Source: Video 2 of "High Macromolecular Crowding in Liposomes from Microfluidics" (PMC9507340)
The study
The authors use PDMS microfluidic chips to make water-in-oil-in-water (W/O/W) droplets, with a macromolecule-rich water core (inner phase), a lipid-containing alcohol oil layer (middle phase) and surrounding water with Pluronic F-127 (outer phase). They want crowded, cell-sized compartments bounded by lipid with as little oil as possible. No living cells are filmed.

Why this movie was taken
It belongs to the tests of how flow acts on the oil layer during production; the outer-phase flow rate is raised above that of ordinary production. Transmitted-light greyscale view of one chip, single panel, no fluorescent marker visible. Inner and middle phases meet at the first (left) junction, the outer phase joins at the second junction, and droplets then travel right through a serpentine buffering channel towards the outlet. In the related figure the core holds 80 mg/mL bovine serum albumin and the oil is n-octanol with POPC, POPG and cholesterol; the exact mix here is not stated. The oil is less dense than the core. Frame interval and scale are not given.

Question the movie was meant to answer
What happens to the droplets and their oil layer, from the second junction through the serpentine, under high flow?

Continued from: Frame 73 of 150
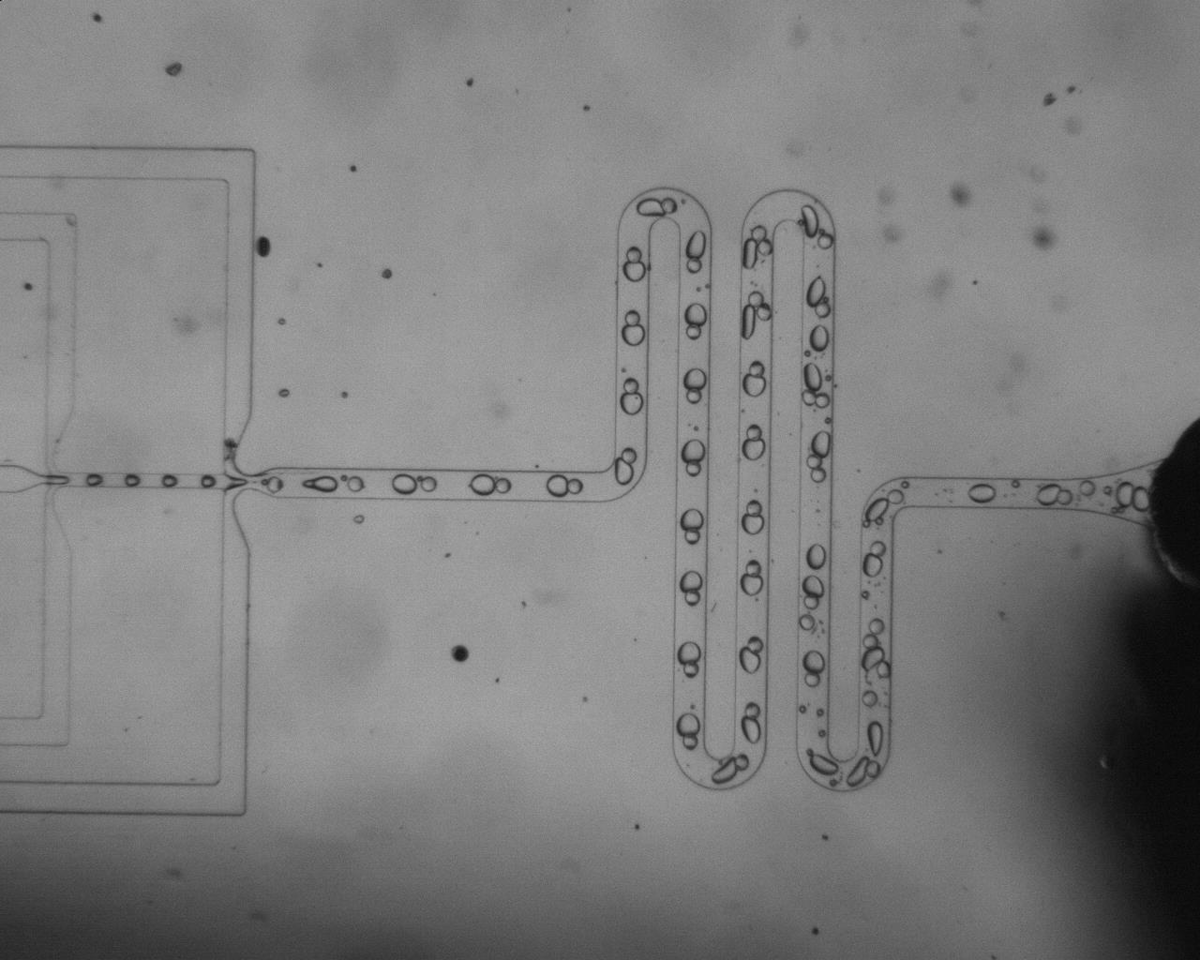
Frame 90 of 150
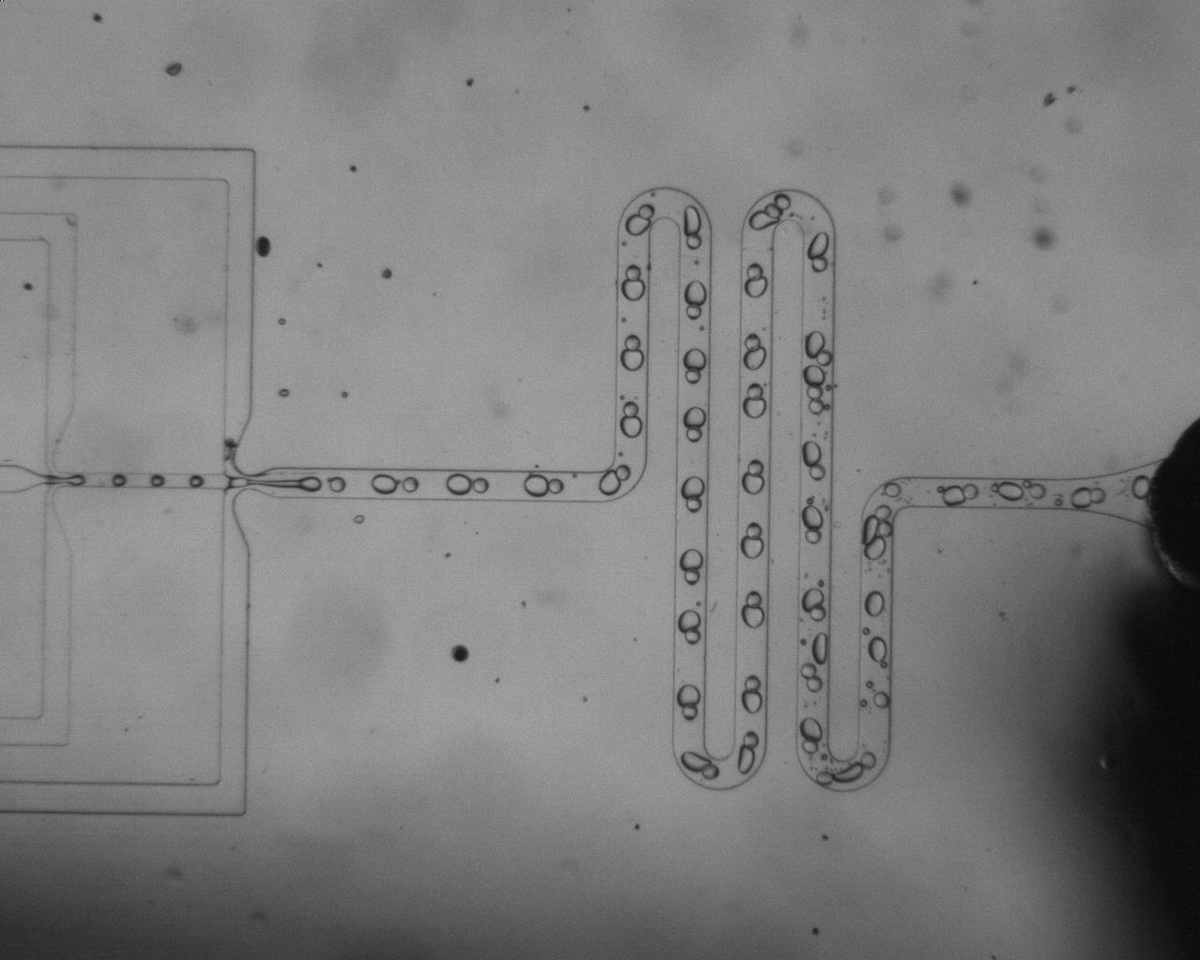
The chip passes through four more bouts of satellite shedding, each followed by recovery. Triplets repeatedly fill the straight channel and first leg, with clean doublets between, and doublets now occupy most of the first three legs. Satellites, clusters and stretched bodies are concentrated from the fourth leg onward. Upstream, the cores enlarge and close up with every bout and are now back to their smaller, wider-spaced state, again placing the origin of the beat at or before the first junction, or in a pressure change that reaches it.

At the second junction, outer flow has drawn the oil into a long thread ending in a bulb, just behind a freed core-sized body. The young doublets are nevertheless clean, so a long thread alone does not produce large satellites; how the link to the core breaks probably matters more.

Tiny fragments do recur between doublets in the first leg, so my idea that the link retracts or merges completely in clean mode was too strong. Some of it probably breaks into much smaller droplets. Even the orderly mode therefore seems to scatter a little oil, alongside the larger, probably oil-rich partners.

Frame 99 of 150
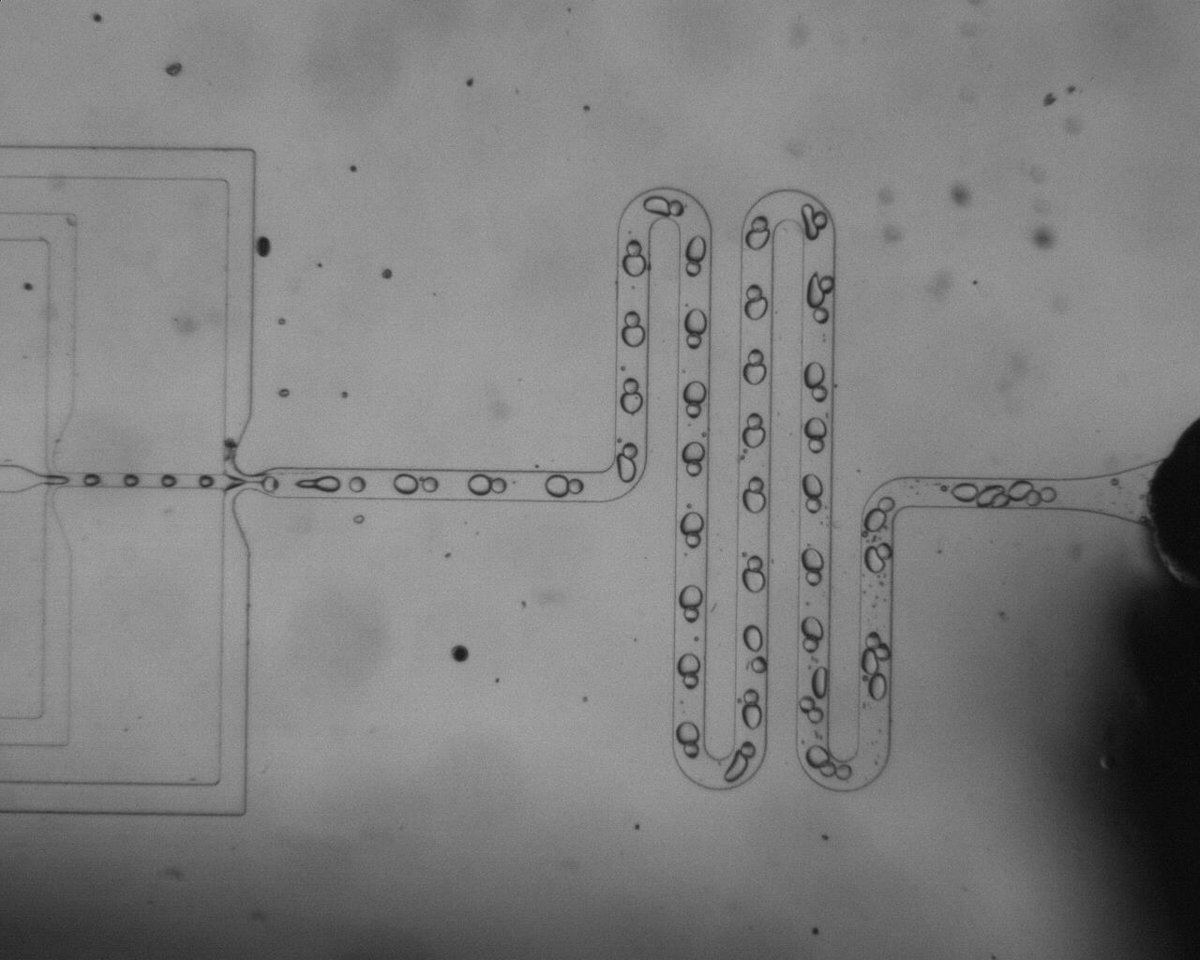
The second junction runs through two more bouts of satellite shedding and recovers from each. Clean doublets now extend through most of the fourth leg, the longest ordered run since the previous frame, so the pairs can survive nearly the whole serpentine. Clusters and fine fragments remain mainly in the last leg and outlet.

This frame catches the pairing sequence in a single view, supporting my earlier reconstruction. A freed bulb, its tail still pointing upstream, lies between two core-sized bodies: one ahead of it and another just past the junction. The bulb is therefore probably oil fed in between successive core releases and cut off around the passage of the next core. Farther along, each larger body nearly touches the core ahead, so it evidently joins the older core. It probably travels faster than that smaller body.

At the outlet, crowded bodies press together but keep separate outlines. Lipid and Pluronic probably slow their merging, though contact may simply be too brief.

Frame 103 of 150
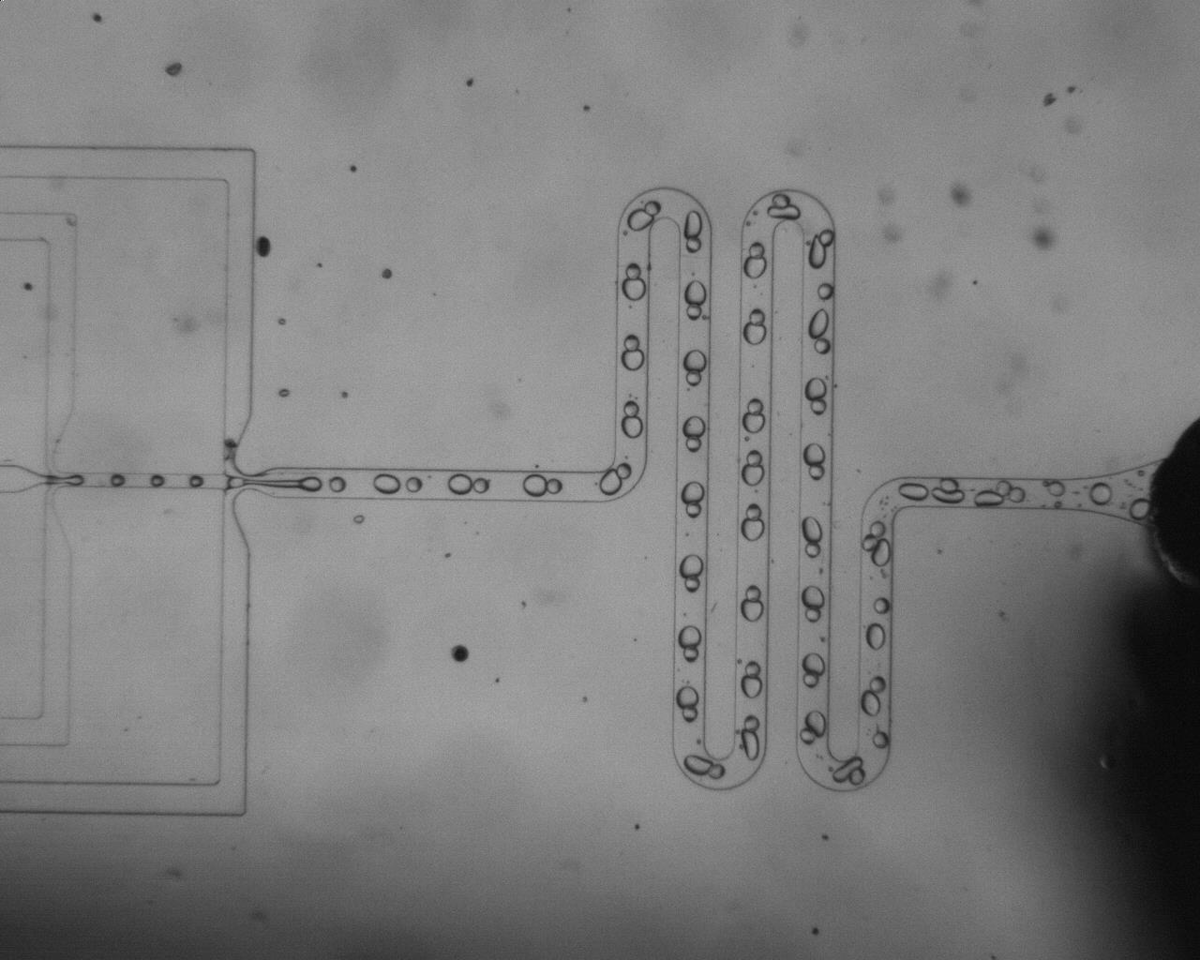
The second junction goes through another bout of satellite shedding and recovers. Satellites accompany pairs in the first two legs, then spread into the fourth as disorder and clustering grow, and now linger mainly in the last leg and outlet. Mostly clean doublets have refilled the legs behind them. The same bends therefore carry scrambled and orderly batches in turn, again tracing disorder to how the oil breaks at birth.

The orderly pairs suggest why they last. Through all four long legs, the smaller, core-sized partner usually leads, with the larger, probably oil-rich body nestled behind it. If the larger body tends to travel faster, as its catch-up in the straight channel suggests, flow would hold the two together without needing strong lipid adhesion. A lone core-sized body early in the fourth leg shows that this hold can fail.

At the junction, a long thread again feeds a bulb behind a freed core-sized body while young doublets remain clean, so thread length alone still does not predict satellites.

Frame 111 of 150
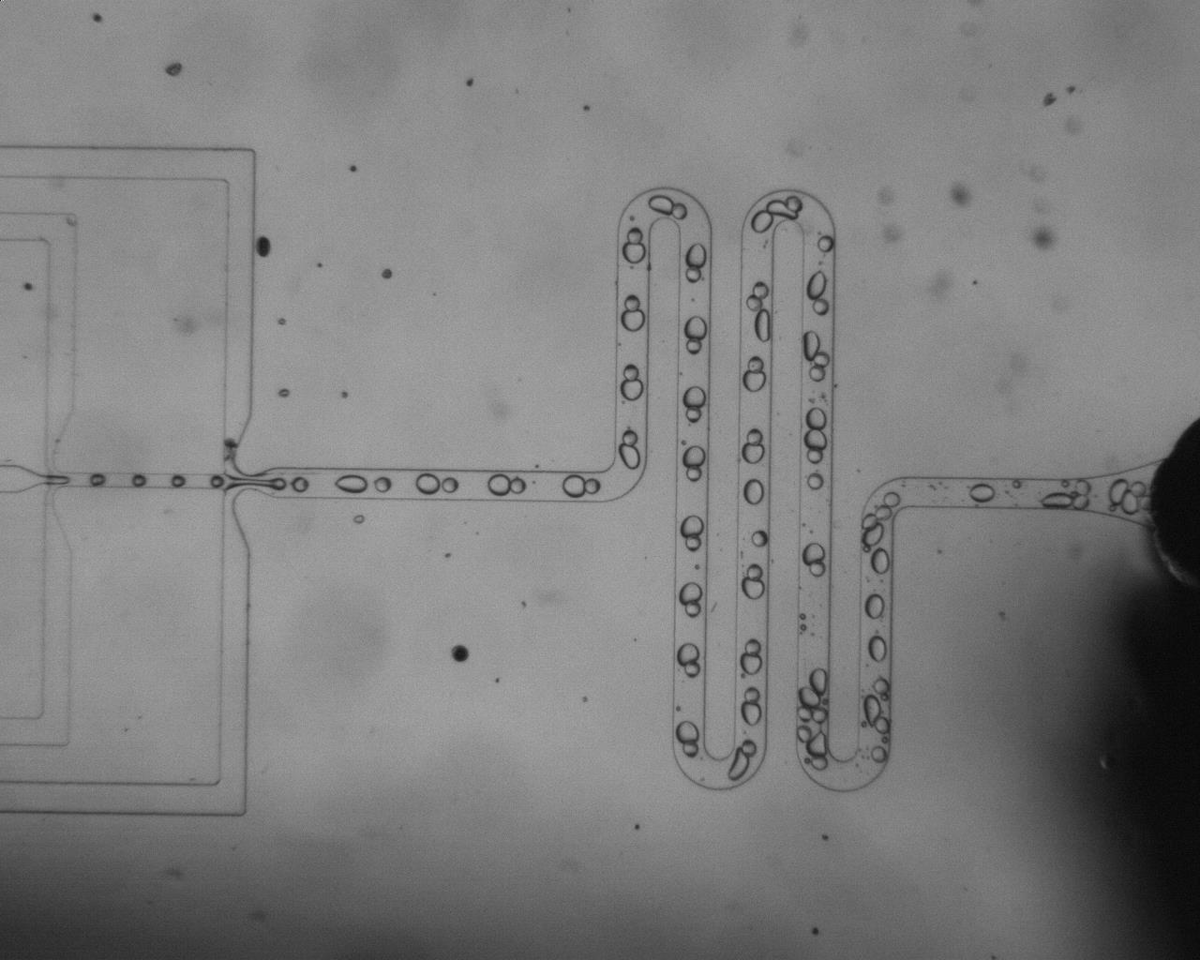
The second junction passes through two more bouts of satellite shedding. Each batch moves from the early legs into the later ones while clean doublets refill behind it, and the first two legs now carry mostly clean pairs again.

The later legs now show what that history costs. Near the end of the fourth leg, several large and small bodies have bunched into a dense cluster, with a stretch nearly empty except for tiny fragments just upstream. Faster large bodies probably run up behind slower small ones, and the resulting queue leaves a gap behind it. The crowded bodies still show separate outlines, so there is no clear sign of wholesale merging.

In the third leg, a lone larger body precedes a lone smaller one, the reverse of the usual order. The larger has perhaps slipped past its partner, which would fit pairing held mainly by flow, though these two may not have started as a pair.

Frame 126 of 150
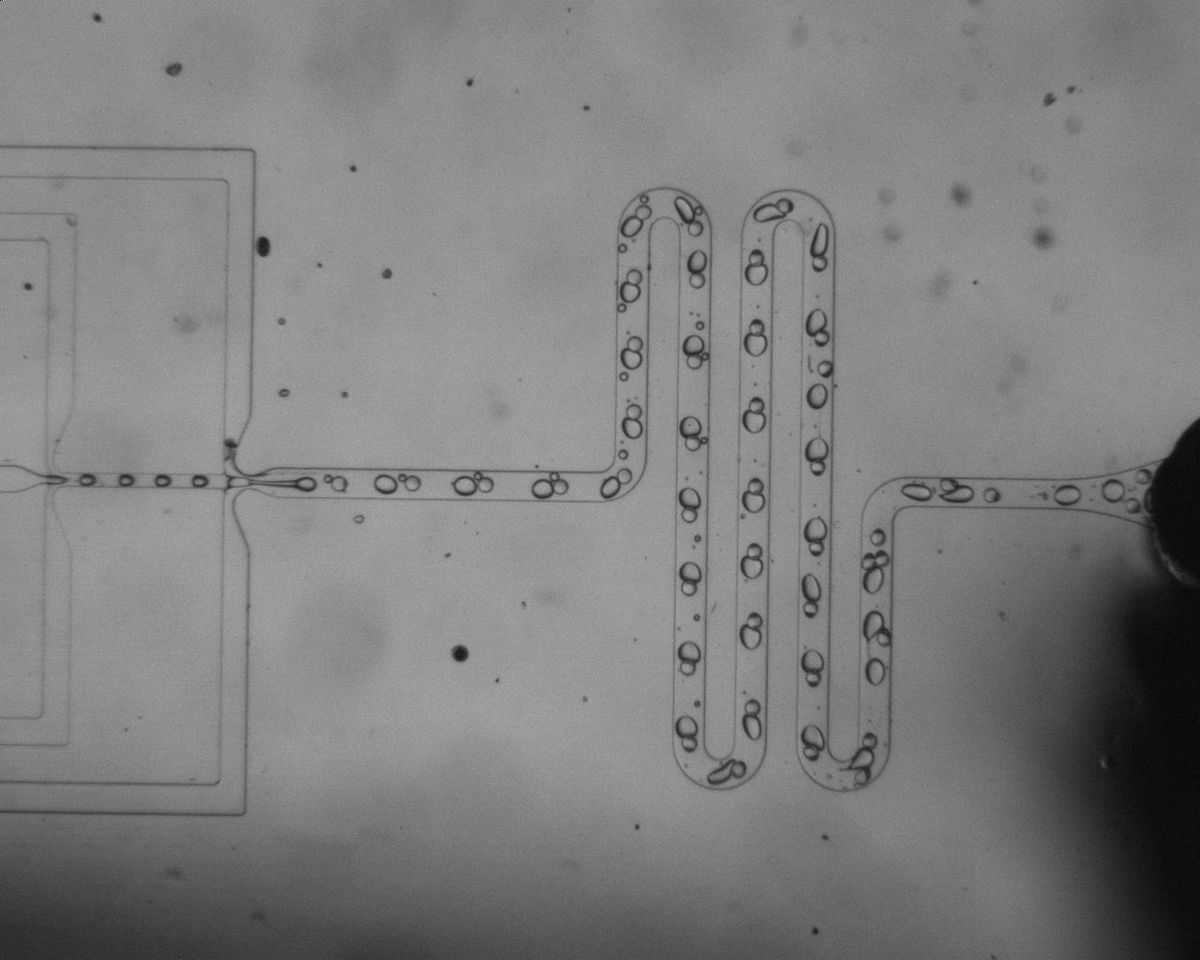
The second junction passes through further bouts of satellite shedding and recovery, and is shedding again now. Fresh triplets fill the straight channel, while most of the third leg still carries clean doublets from the preceding orderly spell.

The boundary between them suggests how a bout begins. Along the lower second leg, only tiny droplets separate the older pairs; satellites are larger in the younger upper part and in the first leg. The oil link therefore probably leaves more volume at each successive breakup until it yields a full satellite, although size-dependent lag could also sort the droplets. This revises my picture of an abrupt switch between two modes: onset, at least, looks graded. A smooth rise and fall in the core-to-oil supply could drive it, since across these bouts the upstream cores swell and crowd gradually, not all at once.

At the junction, a satellite again sits between the freed core-sized body and the bulb on its long thread. Downstream, satellites drift from their pairs along the same side wall, consistent with slower flow there.

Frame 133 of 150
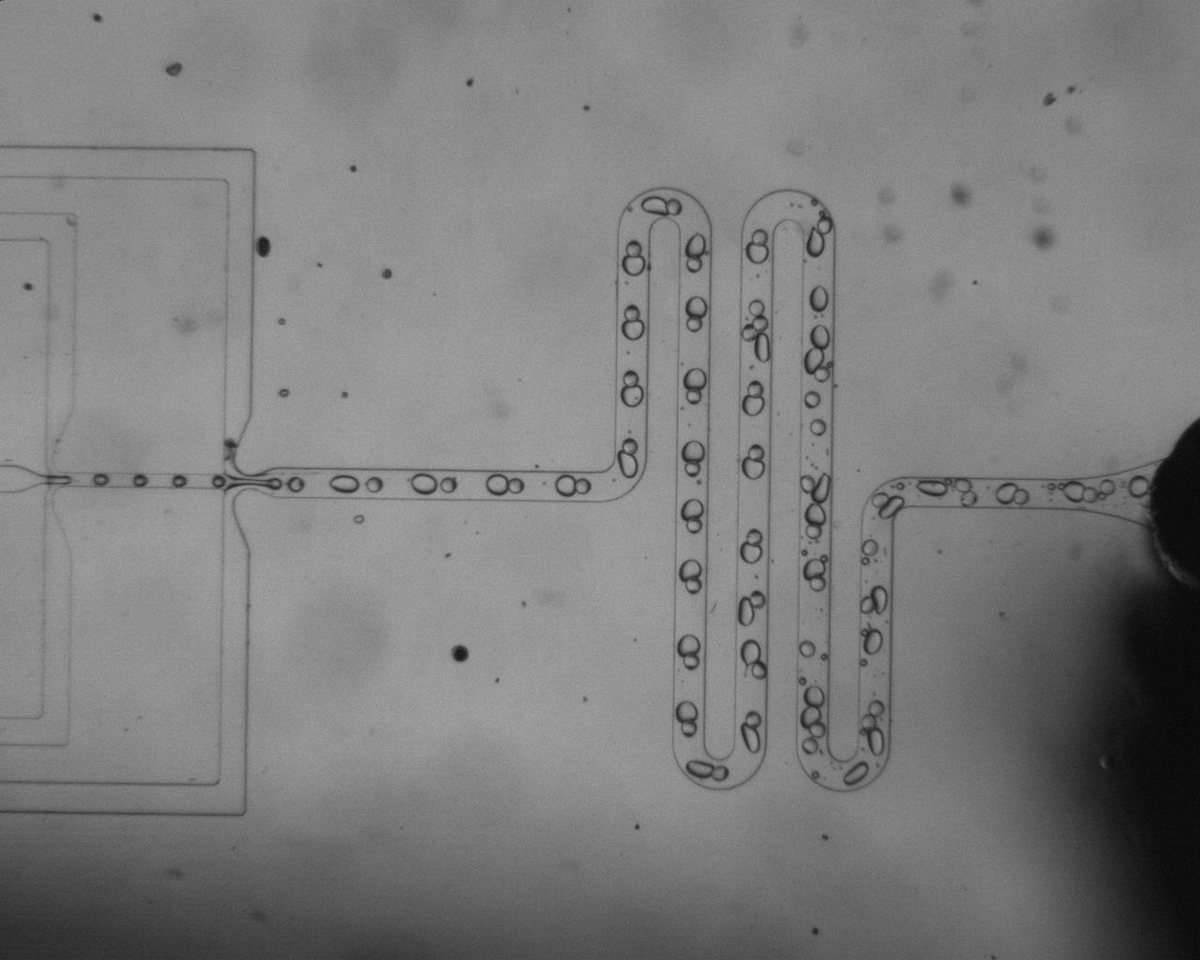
The second junction ends the bout under way at the last frame, runs clean until doublets fill the first three legs, sheds once more, then recovers. Clean pairs now occupy the first two legs, while clusters, lone bodies and fragments lie from the upper third leg onward.

The two bouts follow much the same course and start four frames apart, the beat seen throughout. Such regularity points to a periodic driver more than the instability of each breakup. Uneven pumping of the core or oil stream would fit, since cores swell and close up in phase with the bouts, although pressure feedback from the filled channel remains possible. Recovery also looks graded: as the second bout faded, clean new doublets followed pairs separated by tiny droplets, with larger satellites farther ahead. The oil link probably leaves less volume at each breakup as conditions return.

Along the straight channel, the gap between each oil-rich body and its leading core-sized partner again closes to contact. Recovery therefore restores regular pairing, but not oil removal, and earlier disorder still heads for the outlet.

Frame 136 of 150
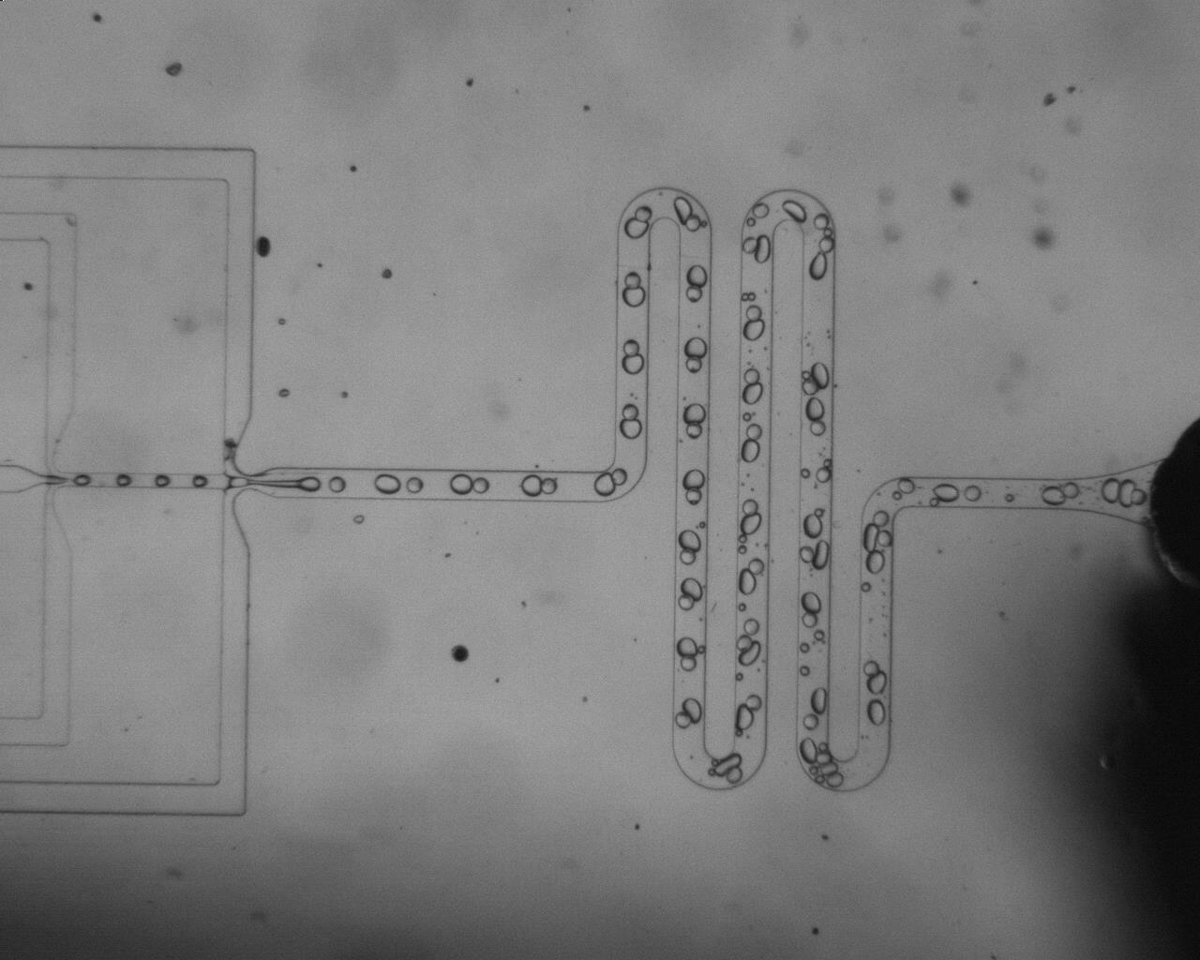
The second junction completes another full cycle. Clean doublets first fill three legs, then triplets and satellites spread through the straight channel and those same legs. Clean pairs have now returned to the straight channel, the first leg and the upper second leg. The bout begins four frames after the last one, again on the beat of a recurring driver.

The bout separates what happens at birth from what happens later. Along the straight channel, units keep much the same spacing in both modes, so core release probably continues at a steady rate. What changes is the make-up of each unit: in shedding, the upstream cores are larger and the oil-rich partners smaller, so less oil probably accompanies each core and the link to it breaks differently. By the second leg, clean pairs stay evenly spaced, whereas those accompanied by satellites sit at uneven, sometimes shorter intervals, as in its lower half now. In the third leg they crowd further, and stretched bodies press together in the bends beyond. This supports slow satellites near the wall disturbing the flow of the pairs, with bunching building up in transit.

